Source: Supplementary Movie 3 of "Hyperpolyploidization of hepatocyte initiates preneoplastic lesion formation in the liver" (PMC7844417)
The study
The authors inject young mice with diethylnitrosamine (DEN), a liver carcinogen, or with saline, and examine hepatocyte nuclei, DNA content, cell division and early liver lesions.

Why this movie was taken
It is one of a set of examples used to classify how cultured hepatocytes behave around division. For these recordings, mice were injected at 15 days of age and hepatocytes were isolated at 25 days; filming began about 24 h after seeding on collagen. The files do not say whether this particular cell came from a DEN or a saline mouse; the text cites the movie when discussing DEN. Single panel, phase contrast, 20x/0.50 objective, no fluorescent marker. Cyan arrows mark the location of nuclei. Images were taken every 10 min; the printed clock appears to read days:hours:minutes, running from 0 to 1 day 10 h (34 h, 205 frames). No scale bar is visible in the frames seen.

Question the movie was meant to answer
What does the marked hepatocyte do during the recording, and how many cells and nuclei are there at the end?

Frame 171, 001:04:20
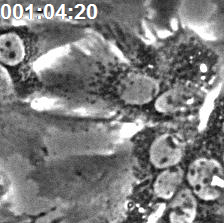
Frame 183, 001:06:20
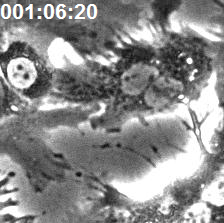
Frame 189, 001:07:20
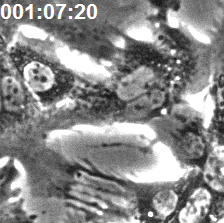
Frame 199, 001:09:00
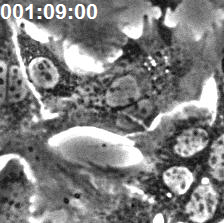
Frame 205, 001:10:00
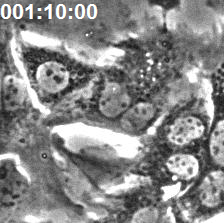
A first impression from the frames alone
A second, adjacent binucleate cell also takes both nuclei into mitosis and shows no clear final border. The nearby cell loses both nuclear outlines by 29:50, recoils, and has two new nuclei by 30:50 that end in dark granular cytoplasm with no clear border at 34:00. Two neighbouring binucleate cells, about 27 h apart, thus follow a similar two-nuclei-in, two-nuclei-out path. This could be chance, a shared property (cell age, DEN exposure, clonal origin) or a culture effect that makes abscission fragile. If it recurs, binucleate hepatocytes may raise ploidy while keeping their nuclear number. The second cell is followed for only about three hours after its division.

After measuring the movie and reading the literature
Neighbouring two-nucleus liver cell divides, likely stays joined
One unmarked liver cell with two nuclei, lying beside the marked one, also went through division with both nuclei and came out with two nuclei and no border visible by the end of filming three hours later, a kind of failed separation the same paper already describes.

What cannot be tested comes first. These files hold no membrane or DNA stain, no spindle marker, no unselected set of divisions, and only 3 h 10 min after this division. Neither cause, ploidy nor neighbour influence can be shown.

What is seen is one division in one unmarked cell. A hepatocyte with two touching nuclei, followed for more than 29 h, loses both nuclear outlines by frame 180 (29:50), retracts and brightens, and has two new nuclei by frame 186 (30:50). A bright cleft between them closes by frame 193 and the nuclei approach from about 60 to 36-41 px. 

Is there a border at the end? With the nuclei masked, the brightest line in the gap reads 64-96 in 6 of 6 late frames. A real border in the same frames reads 179-222 (4 of 4), and Movie 5's complete division 185-255 (11 of 11 frames). Movie 5's failure falls to 79. Several results go the other way. Few lines fit in this narrow gap. The marked pair, a failure according to the authors, reads up to 253 at frame 59 and does not converge early. The unmasked gap mean rises at 204-205. Two earlier measures separated the cases poorly and are set aside. Failing bridges can last 1-4 h in cultured mouse hepatocytes, so the end may not be final. I give a joined outcome about 78%.

The wider idea is weak. Across the movies I count six divisions that start with two nuclei: three joined by the authors' account, this one probably joined, one unreadable (Movie 4's neighbour), and one that separates completely (Movie 5). Most are showcase examples, so they give no rate, and the last shows that two nuclei do not prevent separation. Neighbour concordance rests on one pair, with one member selected for failing.

The paper already reports two successive abscission failures yielding binucleate cells with enlarged nuclei, and its reviewer faulted Movie 4 for the same short follow-up. Figs 1 and 5 and Supplementary Fig. 5 do not split outcome by starting nuclear number or by neighbour. Earlier work describes the same failure, and a review describes binucleate cells dividing to two mononucleate cells. What is left as new is one more example.

Verdict: a sound observation of a probable failed division, of a known kind. Rescoring the recorded divisions by starting nuclear number and neighbour outcome would decide the rest.

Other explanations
1) Complete separation with a thin unseen border, or separation after the film ended (about 19%). For: phase contrast, 3 h follow-up, gap mean rises to 114-133 at 204-205. Against: 64-96 in the masked test against at least 179 at real borders. 2) Tracking error, or a nucleus drifting in from outside the crop (about 3%). For: the cell is nearly out of view at 182-185 and the lower daughter appears near the edge. Against: both outlines vanish within 20 min, with mitotic retraction and re-spreading. 3) Shared cause in neighbours (DEN, clone, age, density): compatible with any outcome above; no test, 1 pair only. A fixed inability of binucleate cells to separate is contradicted by 1 of the 6 binucleate divisions (Movie 5 second round). 4) Failure without a furrow rather than abscission failure: the cleft at 186-191 disfavours it, but that cleft may be retracted cell edge, so the class is not settled.

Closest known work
Nearest: PMC7844417 (source; opened), which reports repeated abscission failure in a cell that has become binucleate. Left as new: one more unmarked, adjacent example, and no more. PMC5740157 (opened, passages): same failure in cultured mouse hepatocytes, 28 of 526 wild type (5.30%) and 126 of 717 Per-null (17.5%); bridges last about 20-40 min normally, 1-4 h in failures; no neighbour analysis in passages read. PMC11090133 (opened, passages): human hepatocyte organoids, late furrow regression gives binucleate cells; live tubulin and membrane markers, different system. PMC3485502 (review; opened, passages): binucleate 2x2n cells divide to two mononucleate 4n cells, which can later form 2x4n cells; here the separation step seems to be skipped. PMC7843634: abstract opening only, not opened; polyploid hepatocytes proliferate and reduce ploidy. One search on clustering or correlated failure gave no direct match.

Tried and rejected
Minimax path: nuclear rims contaminated it at 200-205 (146-212 there, against my reading) and it missed a visible border in Movie 5 (94 at frame 138); rejected. First line detector: 2-11 for the second cell at 200-205, but 14-54 at the real border, 13-35 in late complete-division frames, 9-50 in the marked failure and 15-60 in Movie 5's failure; poor separation, replaced by the masked test. Nuclear areas: depend on threshold (1059 or 693 px at frame 175), so no ploidy claim. Movie 4 unmarked neighbour: two adjacent nuclei, plate-like figure at frame 94, close in time to the marked mitosis, one daughter followed with a bright line beside it, the other lost; not scored and possibly a separation, which would count against neighbour concordance. Movie 7 unopened (limit of five).

